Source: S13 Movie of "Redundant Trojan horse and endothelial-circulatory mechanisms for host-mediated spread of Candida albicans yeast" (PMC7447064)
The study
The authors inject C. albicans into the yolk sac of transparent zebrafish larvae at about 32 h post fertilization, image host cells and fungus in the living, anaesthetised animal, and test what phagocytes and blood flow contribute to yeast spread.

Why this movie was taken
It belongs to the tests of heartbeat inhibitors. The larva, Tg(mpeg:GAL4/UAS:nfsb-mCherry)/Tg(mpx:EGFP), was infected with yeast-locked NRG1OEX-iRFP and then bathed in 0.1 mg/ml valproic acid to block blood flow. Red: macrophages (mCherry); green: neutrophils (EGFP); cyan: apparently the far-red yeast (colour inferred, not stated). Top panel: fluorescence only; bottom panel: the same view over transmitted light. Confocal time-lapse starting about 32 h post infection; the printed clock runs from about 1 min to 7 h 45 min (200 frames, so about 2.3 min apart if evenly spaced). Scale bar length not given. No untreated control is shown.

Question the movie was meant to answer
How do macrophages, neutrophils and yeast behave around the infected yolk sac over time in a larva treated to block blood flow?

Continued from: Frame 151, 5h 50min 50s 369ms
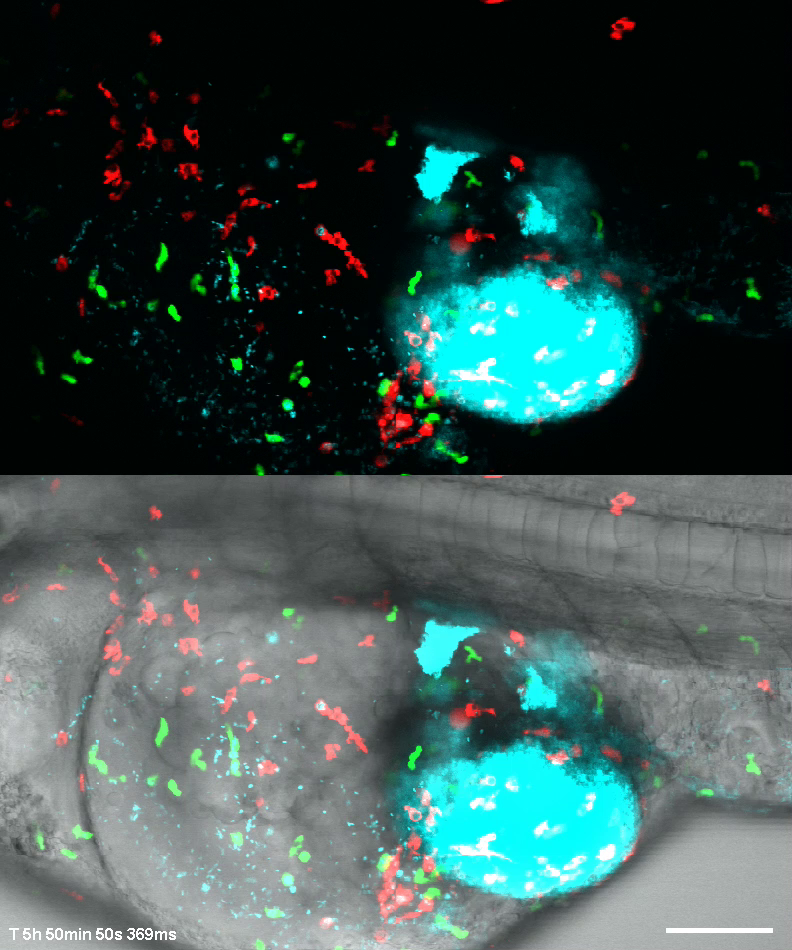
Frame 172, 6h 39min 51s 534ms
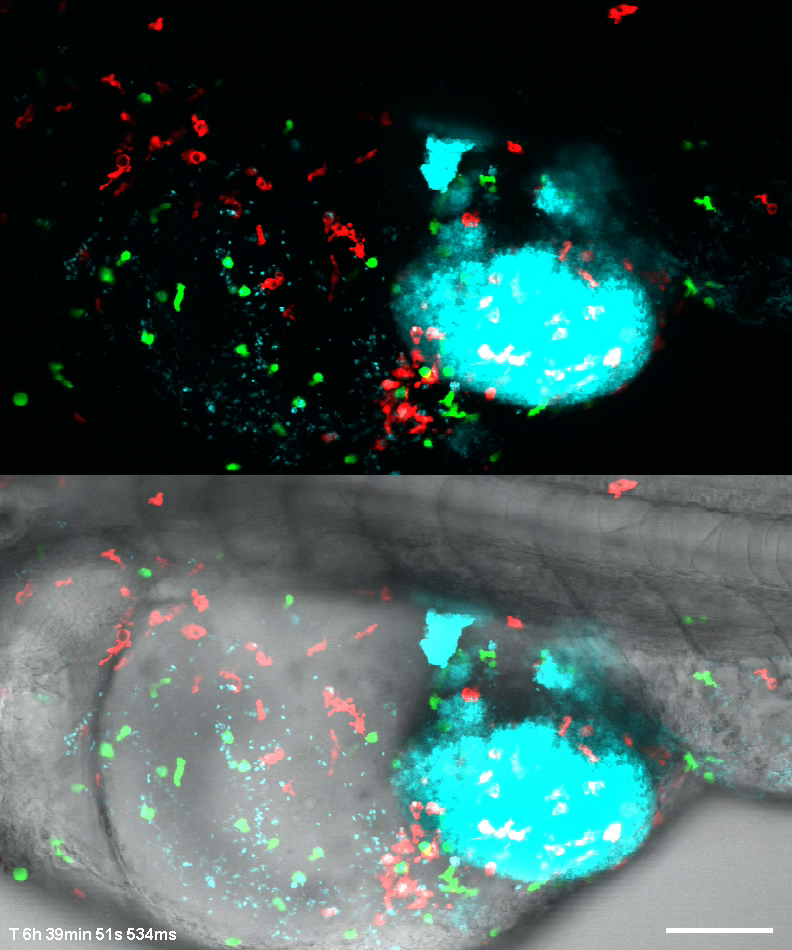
Macrophages and neutrophils are now making repeated contact at the main mass's anteroventral corner, yet the yeast there persist. Their signals overlap at about 6 h, 6 h 7 min and again near 6 h 23 min, then several neutrophils spread along the ventral edge. These meetings could be shared attack or transfer of yeast, or simply stacking in depth.

The swollen macrophage remnant separates from the macrophage touching it just before 6 h, holds its brightness until about 6 h 2 min, then vanishes within 5 min. An abrupt loss away from that neighbour fits rupture better than engulfment by it; a blurred neutrophil lies close by, so its role and a depth change stay open.

Yeast signal thickens into a granular column between the mass and the large dorsal lobe, with neutrophils along it, and the mass shifts dorsally and posteriorly. Growth may contribute, but the yolk's anterior border also draws inward and its folds fade, so deformation is probably involved. The puncta just beyond that border gather into a loose group beside a macrophage there, which shows some yeast signal around 6 h 7 min, so the spill stays local and partly contacted. The carrier macrophage still encloses yeast; the signal varies in brightness, so digestion cannot be inferred.

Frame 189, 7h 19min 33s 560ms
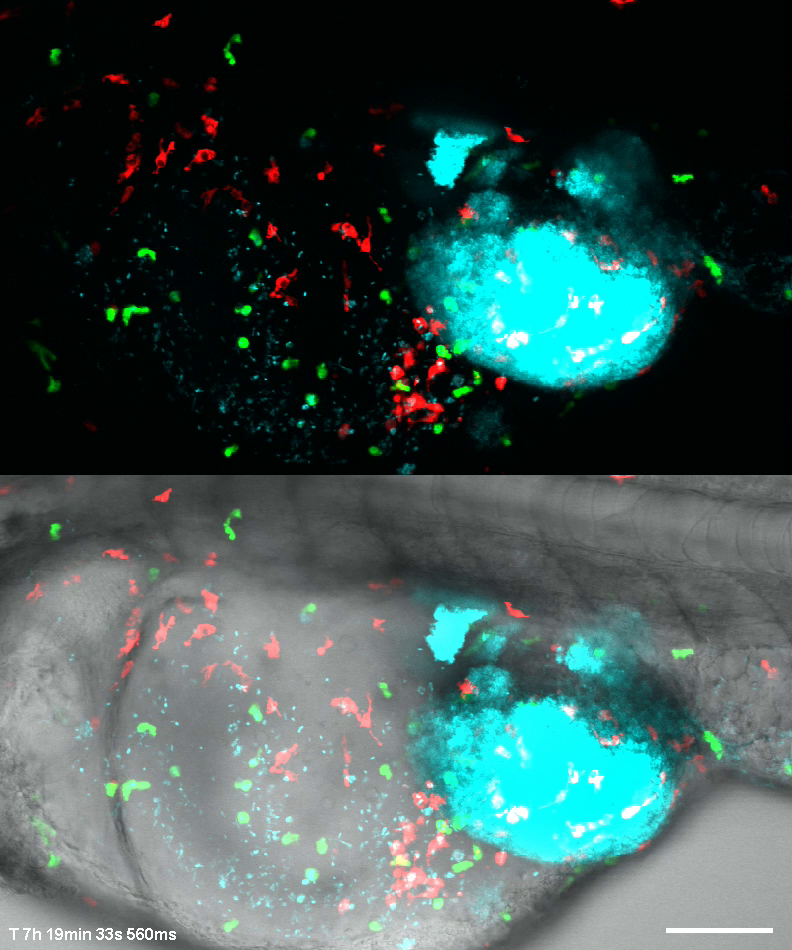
Neutrophils keep patrolling between the yeast and surrounding tissue, while macrophages stay largely committed to local sites. Several neutrophils thread through the macrophage cluster at the mass's anteroventral corner, but their overlaps shift from cell to cell, so these are probably successive short contacts rather than stable pairs. A small yeast clump among them persists despite this attention. Other neutrophils gather at the anterior yolk border from about 7 h, and one crawls dorsally off the yolk onto the anterior trunk without visible yeast.

Beneath the large dorsal lobe, a macrophage settles on the yeast column from about 6 h 47 min and becomes speckled with yeast signal, suggesting engulfment or close attachment. The column resolves into separate rounded clumps, so I would not read its earlier thickening as clear growth.

The mass keeps moving dorsally and posteriorly as the anterior border draws inward; whole-larva drift explains part of this. Puncta just beyond the border remain there, with no clear distant seeding.

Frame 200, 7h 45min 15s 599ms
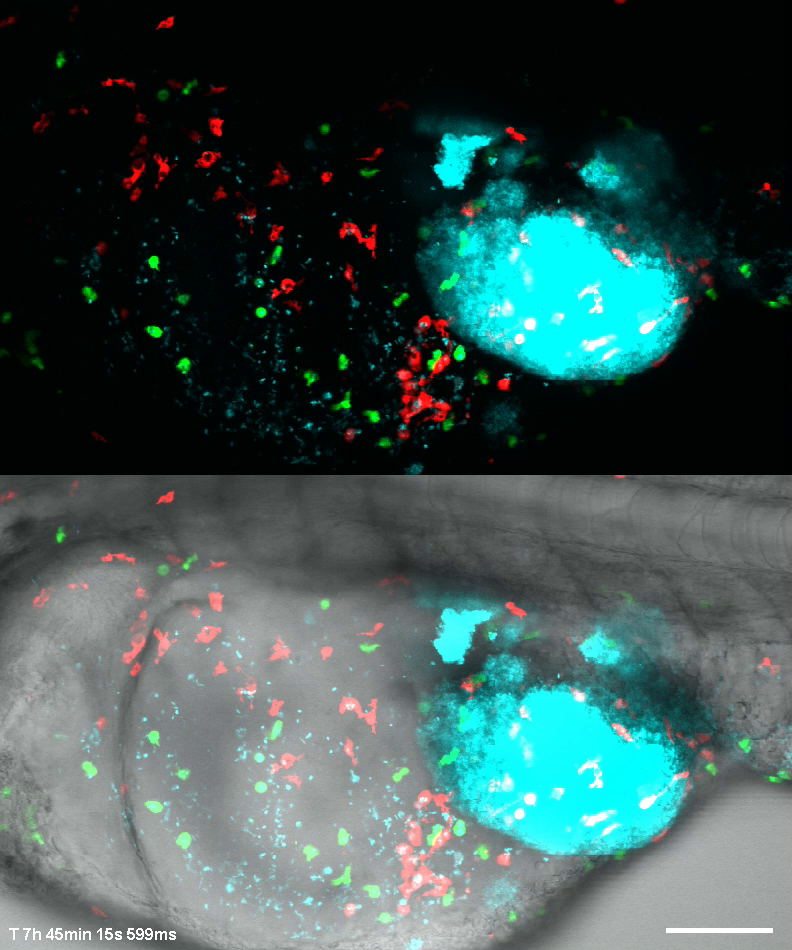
Neutrophils are still searching, and their excursions are reversible. The one that had crawled onto the anterior trunk apparently turns back from about 7 h 27 min and reaches the dorsal yolk edge, without visible yeast. Those gathered at the anterior yolk border separate, so that gathering was temporary. Others crawl along the main mass's anterior shoulder, and two still overlap it at the end.

Macrophages hold their sites. In the anteroventral cluster they overlap neutrophils most clearly around 7 h 34 to 7 h 36 min, then the signals separate, again suggesting short contacts. The macrophage on the yeast column stays, with neutrophil signal now beside it. Anterior macrophages contain or overlie puncta but barely move, so local retention seems likelier here than carriage.

The mass persists and drifts slightly with the yolk border. By the end, yeast have scattered across the yolk, with limited spill beyond it and no clear distant seeding. This fits poor spread without flow, but flow was not measured and no control is shown.

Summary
The infected yolk sac is a nutrient-rich niche where NRG1-overexpressing *C. albicans* is expected to remain as yeast, so spread should depend on host cells, fluid or tissue movement rather than hyphae. At the start, yeast form a dense ventral mass with a sparse network, and macrophages lie over and beneath it. In the first 80 min the dense yeast area roughly halves as network and mass draw together. Neutrophils gather by 31 min, swarm on the anterior yeast from just after 1 h to about 2 h 40 min, then disperse quickly without clearing them. One neutrophil carries yeast ventrally from about 2 h and then holds them almost in place; a macrophage later carries yeast a short way dorsally (3 h 42 min to 4 h 46 min). Puncta over the anterior yolk roughly triple by about 4 h, then plateau. Macrophages otherwise hold local sites, including an anteroventral cluster that forms from about 3 h 5 min and persists; one macrophage swells at about 4 h 55 min and vanishes by 6 h 7 min. The yolk deforms and the mass moves posteriorly, then dorsally, but persists to 7 h 45 min.

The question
Partly answered. Neutrophils crawl, swarm and disperse, and at least one transports yeast locally (31 min, 1 h 18 min, 2 h 16 min, 3 h 12 min). Macrophages mostly stay at local sites, with sustained yeast overlap and one short carriage (3 h 33 min to 4 h 53 min). Yeast scatter within the yolk, spill slightly beyond its anterior border from about 4 h 24 min, and show no clear distant seeding in view. Phagocyte recruitment and movement therefore continue under treatment. The movie cannot show that blocked flow limited spread: flow was not measured, the rest of the body is out of view, and it contains no untreated control. Round cells near the heart that keep their places between frames support stalled flow without proving it.

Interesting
1. A neutrophil with yeast inside its outline leaves contact with a yeast-speckled macrophage, crawls about seven cell diameters and then parks (2 h to 2 h 40 min), as the swarmed clump scatters. Neutrophils may redistribute yeast, perhaps after transfer from macrophages. The carriage is clear; the source of the cargo and its share of the scattering are not. Photoconverting clump yeast, with and without neutrophil depletion, would separate carriage from shedding by the yolk.

2. The yolk vacuolates, and yeast masses shift in opposing directions (2 h 16 min, 4 h 11 min, 4 h 53 min). Failing yolk may move fungus passively. In the study's terfenadine-treated larva the dense yeast area does not collapse over the first 80 min, so blocking flow alone may not cause this; that is one larva with a different starting infection. Uninfected treated and infected untreated larvae, with a labelled yolk syncytial layer, would test it.

3. Macrophages persist in an anteroventral cluster, left behind as the mass slides away, that neutrophils visit briefly (from about 3 h 5 min to 7 h 45 min). It could be an early containment structure or a site of yeast transfer. The persistence is clear; the function is a guess. Metronidazole ablation of the nfsb-expressing macrophages, high-resolution z-stacks and a yeast viability reporter would test it.

